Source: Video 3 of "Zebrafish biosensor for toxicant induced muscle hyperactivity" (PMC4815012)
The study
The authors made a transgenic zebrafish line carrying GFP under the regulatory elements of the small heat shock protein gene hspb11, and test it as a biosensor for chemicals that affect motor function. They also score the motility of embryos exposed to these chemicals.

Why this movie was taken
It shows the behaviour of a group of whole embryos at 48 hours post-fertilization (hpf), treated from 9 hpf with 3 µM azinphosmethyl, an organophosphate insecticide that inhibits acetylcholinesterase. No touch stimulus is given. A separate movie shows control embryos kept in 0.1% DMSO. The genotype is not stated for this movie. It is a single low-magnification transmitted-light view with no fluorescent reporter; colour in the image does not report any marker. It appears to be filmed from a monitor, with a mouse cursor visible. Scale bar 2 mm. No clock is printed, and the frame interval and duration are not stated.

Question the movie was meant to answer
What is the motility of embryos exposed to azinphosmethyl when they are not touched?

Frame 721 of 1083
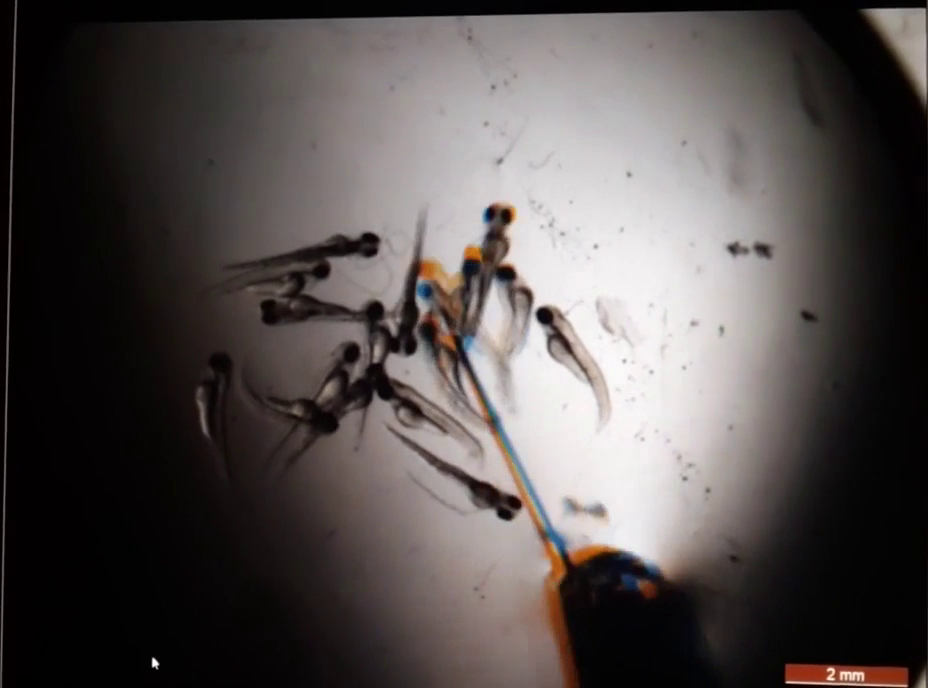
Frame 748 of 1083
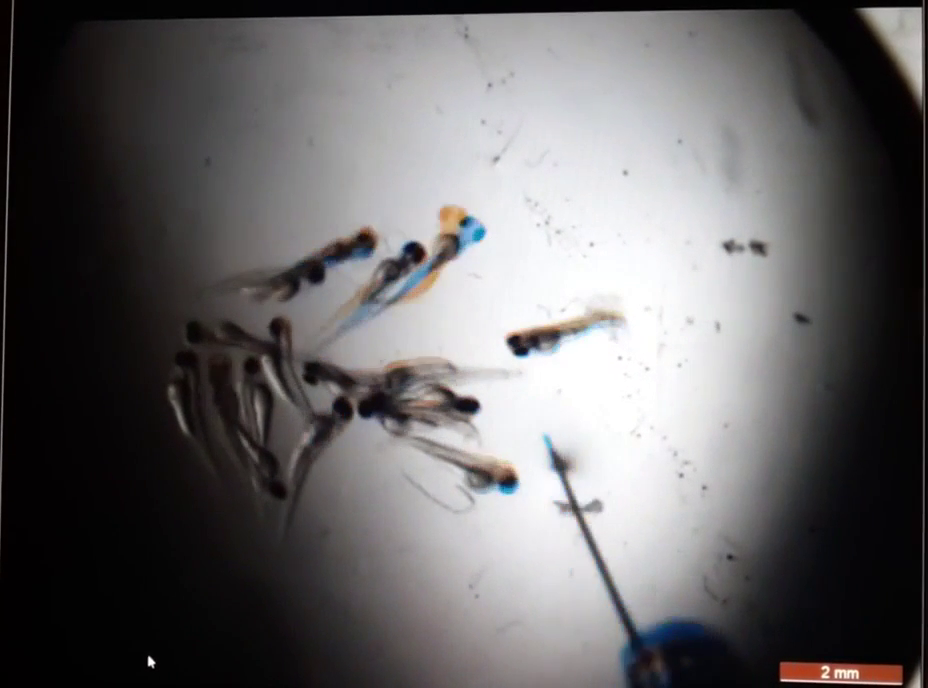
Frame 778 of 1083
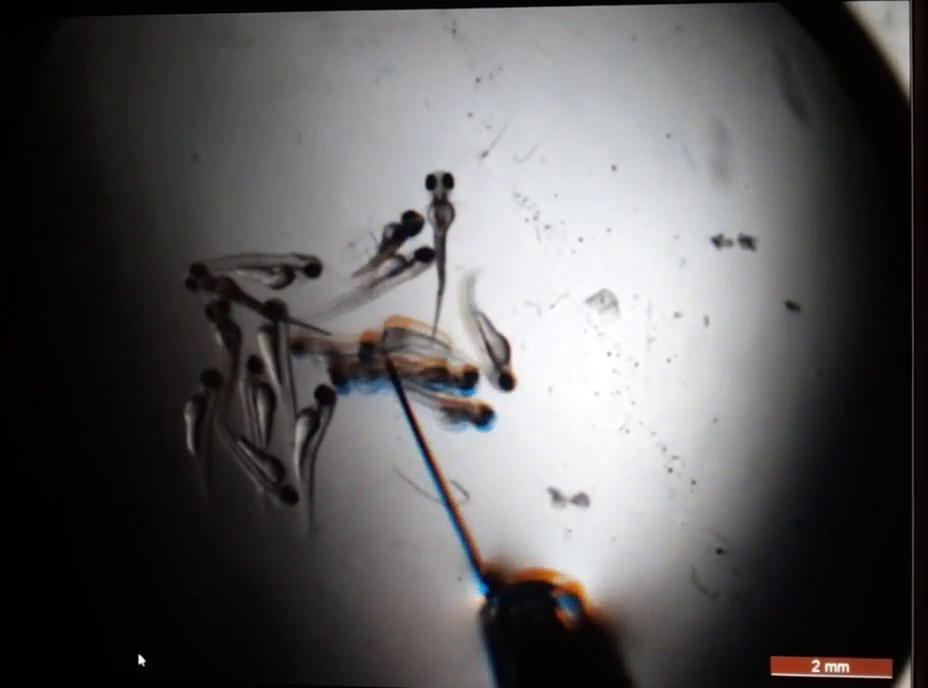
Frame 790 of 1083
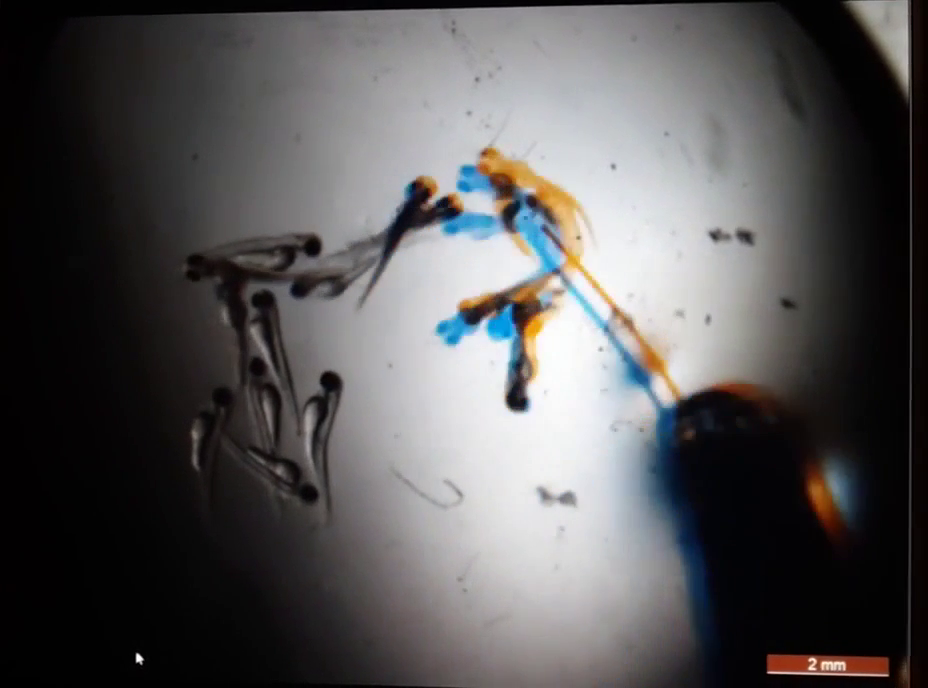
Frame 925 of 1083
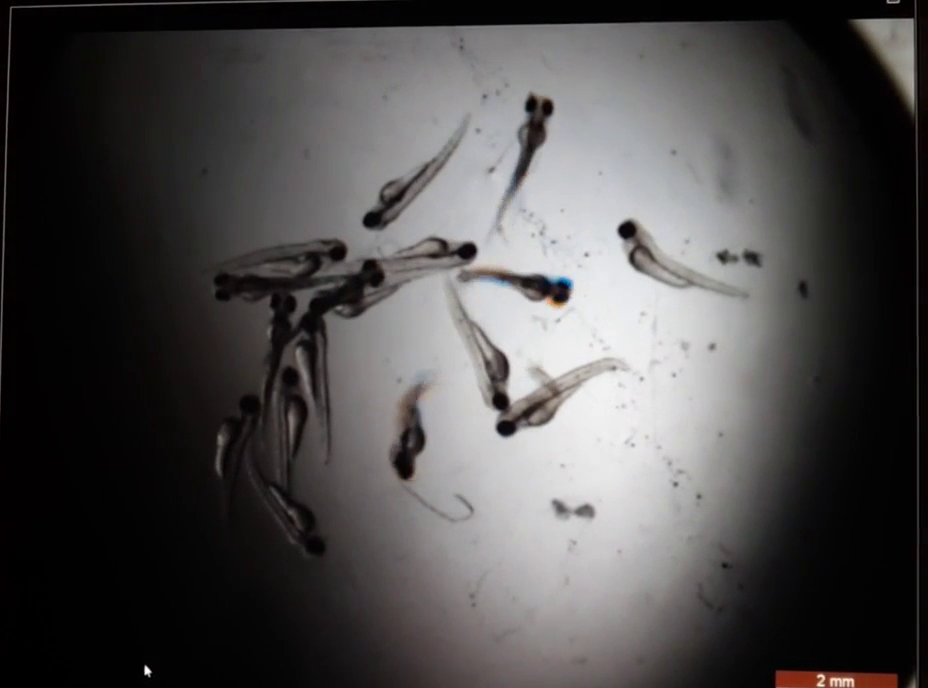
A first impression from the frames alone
A 'resting' embryo glides about 2.5 mm inward at decreasing speed before its visible bout. Note 19 says this embryo holds its place until about frame 947, but the close-ups contradict that. Relative to a fixed speck, its head moves inward at every sampled step (803, 834, 865, 895, 925, 957). The steps are roughly 45, 42, 30, 25 and 14 close-up pixels, about 2.5 mm in all by the scale bar (my approximate reading). The body looks sharp in most samples, turns only gradually, and smears clearly only at 957. A smooth, slowing approach fits passive sliding or decaying flow better than swim bouts, although small bouts between samples are possible. Displacement alone would therefore overstate motility here, and only the later beating part of this animal's journey is clearly active.

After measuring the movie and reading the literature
Embryo pushed by probe drifts without swimming
In one film, one insecticide-treated zebrafish embryo that a probe had just moved slid back more than 2 mm with no tail beat seen in the frames available, rested, and only then swam; one of five untreated embryos tracked in the control film also drifted about 1 mm.

An embryo that changes place has not necessarily swum. One embryo in this film illustrates that, for an ordinary reason: a probe had just moved it. Between frames 789 and 801 the probe carries or pushes it to the right. It then travels back inward, 2.34 mm by frame 925, relative to fixed debris. All 60 kept steps to frame 923 go inward.

What could not be tested comes first. There is no side view, anaesthetised embryo, frame rate or access to every second frame, so the force is unknown and very brief twitches could be missed.

The first reader was right that the embryo moves before its visible bout, but wrong about two details. It does not slow smoothly: speed peaks near 2 px/frame, settles near 1 px/frame, and stops around 922. It also truly rests, moving 0.04 mm from 925 to 951, before the bout begins at 953-955.

Is the glide passive? The body was aligned between successive kept frames and the leftover shape change measured. In the bout it is 0.040-0.086; at rest, median 0.010. In 915-925, still moving, it is 0.011. In 853-913 it is 0.015, above rest, and its maximum matches an artificial tail-tip bend of 6-8 px, about 0.1 mm. In 811-851 it is 0.028 and overlaps the bout, while the embryo rolls and bows. So large beats are not seen after 853, small tremor is not excluded, and the first part is uncertain. I put passive motion at about 80% for 853-923 and 65% for the whole track.

The control film helps, narrowly. Before the probe appears, 1 of 5 tracked DMSO embryos drifts 1.05 mm in frames 41-141 with a straight body; the other four move 0.11-0.37 mm. Insecticide is therefore not needed for such drift. The control caption, that embryos 'do not move', should be read as describing behaviour rather than displacement.

The mechanism is inferred. A plateau and a stop suit sliding or sinking until lodged; stirred water may contribute, though a neighbour moved only 0.09 mm. Coasting is unlikely, since larvae do not glide at this scale.

The source paper scores twitching and touch escape, not distance, so its conclusions are untouched. Passive motion between bouts and sinking are already described in older larvae. What remains is a modest caution for displacement tracking in films with a probe in the dish.

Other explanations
1. Weak active propulsion (tremor below about 0.1 mm, fins, or twitches in undecoded frames): about 15% for 853-923, about 30% for 803-851. For: residual above rest, siblings twitch. Against: no pauses or separate jumps after 853; the visible bout spans several kept frames.
2. Momentum from the push: under 5% for the plateau. PMC10849565 states that larvae do not glide at low Reynolds number, and the plateau disagrees.
3. Water current (a form of the passive account). For: a second embryo moves toward the group, 0.58 mm, slowing. Against: it had beaten shortly before, so it is not a clean tracer, and a neighbour was almost still. A neighbour begins to beat at 915, near the stop: coincidence in time only.
4. Sinking or a sloped or concave floor (another passive form). For: plateau, stop, inward direction. Eye sharpness rises 0.16 to 0.23, but brightness also changes. Untested. I cannot rank 3 against 4.
5. Camera or registration artefact: excluded for this embryo.

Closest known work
Nearest: PMC10849565 (passages opened): larvae are largely passive between bouts, do not glide, and sink when denser, so passive motion is separated from bouts. Same principle; differs in age, swim bladder, side view, no probe. 
PMC10281257 (passages opened): anaesthetised under-inflated larvae sink in a tube. Differs in age and set-up.
PMC5730596 (passages opened): tail beats stir debris and cause false motion in tracking; concerns debris, not embryos.
PMC4815012 (source, passages opened): the same movie, no drift described.
Left as new: only that this occurs in this particular film pair, in one treated and one control embryo.

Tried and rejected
Single exponential slowing. Camera drift. First head tracker merged eye and yolk and was replaced. First rigid-body mask included background; repeated with a fish-only mask, all frames and synthetic bends, which withdrew my earlier wording 'no shape change above background'. Control window cut from 1-165 to 41-141 because the probe is in view by 161. Body length and pitch invalid. Colour fringe not specific. Uniform current not supported. Scripts failed at checks. Searches 23, 24, 28, 29, 33 and 34 returned no report of this drift in their listings; most hits were not opened.

